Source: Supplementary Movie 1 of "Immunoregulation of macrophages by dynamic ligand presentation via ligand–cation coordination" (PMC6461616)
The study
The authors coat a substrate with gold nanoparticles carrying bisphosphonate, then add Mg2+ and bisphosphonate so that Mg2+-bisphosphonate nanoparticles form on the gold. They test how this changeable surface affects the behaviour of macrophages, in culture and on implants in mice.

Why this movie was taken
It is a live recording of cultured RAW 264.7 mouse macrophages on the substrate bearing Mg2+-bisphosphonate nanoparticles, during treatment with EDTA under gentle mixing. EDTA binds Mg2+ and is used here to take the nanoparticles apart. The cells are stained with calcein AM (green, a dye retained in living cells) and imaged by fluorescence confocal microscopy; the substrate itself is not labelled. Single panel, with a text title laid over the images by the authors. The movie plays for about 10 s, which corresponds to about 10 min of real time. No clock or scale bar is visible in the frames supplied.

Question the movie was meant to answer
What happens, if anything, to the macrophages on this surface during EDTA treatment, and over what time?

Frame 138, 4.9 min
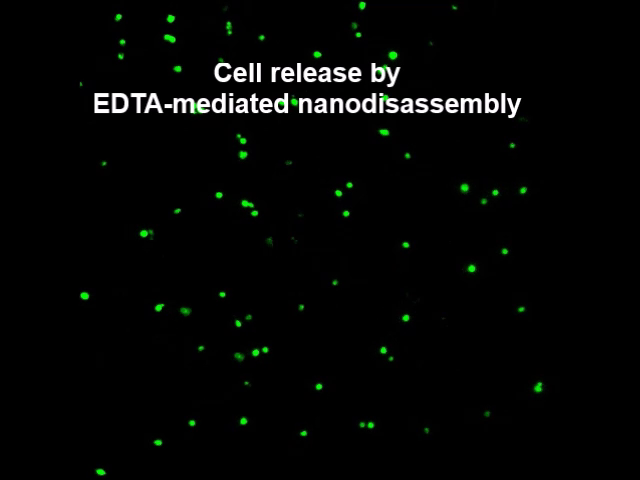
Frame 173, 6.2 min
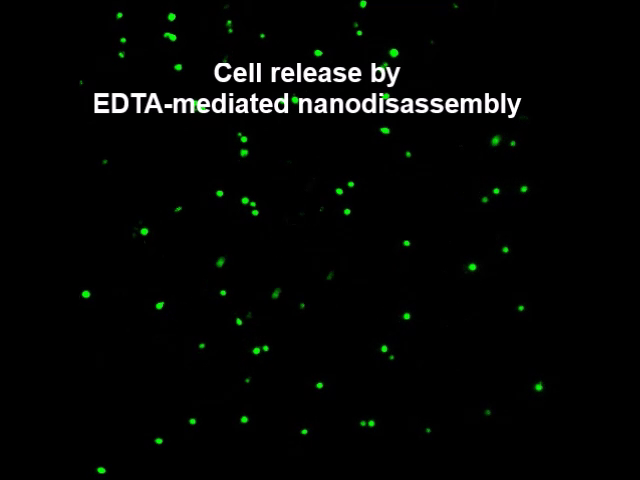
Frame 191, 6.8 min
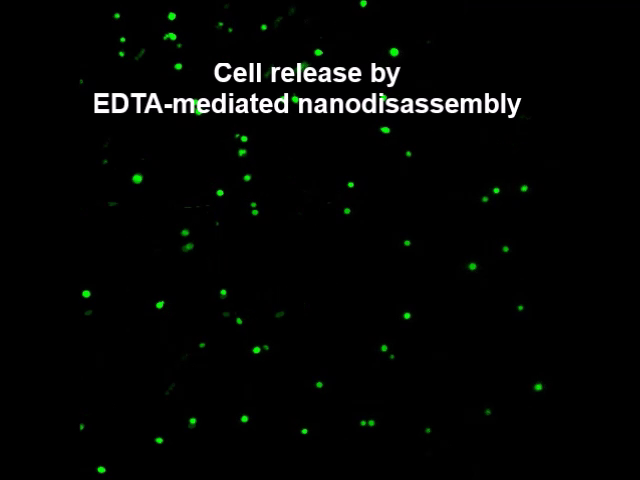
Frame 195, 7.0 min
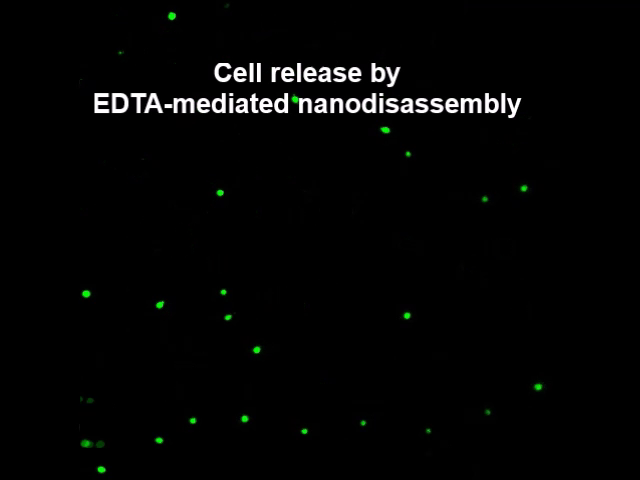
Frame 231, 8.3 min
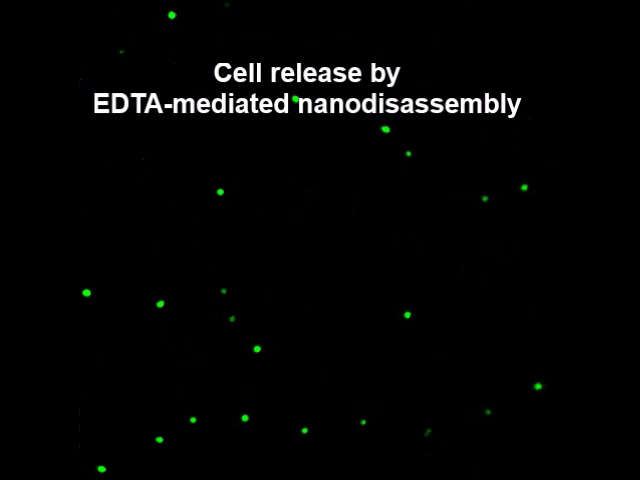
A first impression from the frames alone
Release is threshold-like: long weak leakage, one mass event, then a lull. Seen: through about 6.5 min most cells hold. Several leave by 6.8 min, about two-thirds of those left are gone by 7.0 min, and nearly all of the roughly twenty survivors then keep position and brightness until about 8.3 min. Inference: steady cation chelation could bring many contacts near failure together, so that one flow pulse breaks them and leaves a more strongly bound subset. Cooperative disassembly of the Mg2+-bisphosphonate particles below a critical Mg2+ occupancy would give a similar step. Most departing cells leave no path, so a recording gap or edit is a serious alternative.

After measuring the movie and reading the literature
EDTA-treated macrophages leave in sudden bursts
In the single movie of EDTA treatment, most macrophages hold on for about six and a half minutes and then come off in sudden bursts across the whole view, which fits fluid jolts removing already loosened cells, although the flow was not recorded.

What cannot be tested comes first: the movie has no flow record, labelled particles, clock or mixing-only counterpart, so the cause of the step is inferred.

The macrophages do hold, then leave in a rush, then pause. Of 77 cells static at the start, about 58 remain at 6 min, a leak of roughly 1% per image. Of 66 cells static just before the rush, 15 leave in image 187-190, 29 more by image 195, and 22 remain. Over the next 75 s one of 23 tracked cells is lost, a faint one; one other survivor had dimmed to 0.40. So the lull is real, but 'one mass event' is two large bursts, with five smaller groups later.

Is the step a cut in the recording? The file holds about 64 images, each repeated. A departing cell usually keeps about three quarters, half, one quarter or none of its brightness in its last image, as averaging four scans would give. In the main burst all 29 lost cells split by scan row: 15 of 15 down to row 190 keep at least 0.94 of their previous brightness, and 14 of 14 from row 204 keep at most 0.80; 22 of 22 survivors are unchanged in that image. The scan was apparently near row 195 of its last pass when the cells went. In the first burst 14 of 15 cells fit the same picture. Among the five later groups only three are individually unlikely to be independent losses. A gap, bleaching or focus shift does not explain the row split, though a short gap or an added dose is not excluded.

Departure across the field within about a second suggests a mechanical trigger. The description mentions gentle mixing, and moving objects rise in the two preceding images, but the burst image itself shows almost none. EDTA is needed, since buffer alone removes no cells, and the surface matters, since EDTA removes only about 13% from fixed RGD-gold. Loosening plus jolts is my best account, at 75%; it is close to the reader's flow-pulse idea. A cooperative particle threshold as the direct trigger is unlikely, and as a cause of loosening is untested.

Supplementary Fig. 10 already plots the lag and steep phase. Weakening combined with shear is known (PMC10557764). What remains new is the staircase timing in one movie: '10 min' partly reflects when the dish was disturbed, if the mechanical reading is right.

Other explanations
1. Cooperative particle disassembly as the direct cause of the step. For: long lag, steep loss, and the fixed RGD-gold surface hardly releases with EDTA. Against: two large bursts and five later groups, synchrony under about 1 s, and a lull. No particle signal. As the direct trigger about 6%; as part of the weakening it is untested and may well be true.

2. Recording gap or edit as the cause of the step. For: few departure paths; 26 lost positions read about 0 (maximum 35) in the next image. Against: 14 of 29 cells already lost a quarter inside image 191-194, split by scan row; drift in the step is about 0.06 px against 0.04-0.10 px in neighbours, which is weak evidence. About 4%. A short gap as well, an added EDTA dose or deliberate agitation between 6.5 and 7.0 min is not excluded; agitation is a form of the preferred reading.

3. Focus loss, bleaching or dye leak. Against: neighbours unchanged, lost cells do not return, losses in quarters. For: one survivor does dim to 0.40. About 3%.

4. A liquid front or pipette stroke and not mixing flow. Same mechanical class and included in the 75%; cannot be separated.

5. Video cross-fade. Gives fixed fractions, but not a split by scan row. About 3%.

Remainder (about 9%): unknown or mixed causes.

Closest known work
PMC6461616 (source, opened): same experiment; plots the sigmoidal release, does not report bursts or the lull.

PMC10557764 (passages opened): nearest in logic. Trypsin weakens adhesion while flow removes cells, and the fraction left depends on shear. Differs: enzyme, controlled flow, no field-wide bursts in the passages read.

PMC4094514 (passages opened): cation level sets attachment strength; detachment against shear is sigmoidal. Differs: fibroblasts, spinning disc, no chelator time course.

PMC9299442 (passages opened): EDTA harvest of macrophages uses pipetting or scraping. Endpoint only.

PMC2925891 (search result only, not opened): theory of cooperative bond clusters, relevant to rival 1.

Searches for burst detachment and for pulsed flow with chelator gave no match. Left as new: only the timing, that release in this movie is a staircase of near-simultaneous bursts.

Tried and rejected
The first count used a text mask covering much of the field and was redone. A check skipped the image at frames 182-186; a check restores it. My earlier limit of about 0.15 s on the spread of departures was too tight and is replaced by under about 1 s. My earlier split used 22 of 29 cells with two discordant ones set aside; it is redone on all 29, and relative to the image before, none is discordant. Crowding (p=0.38), brightness (p=0.10) and x position (p=0.68) do not separate survivors from lost cells; y is borderline (p=0.06). No scale bar, so no shear or speed was estimated.

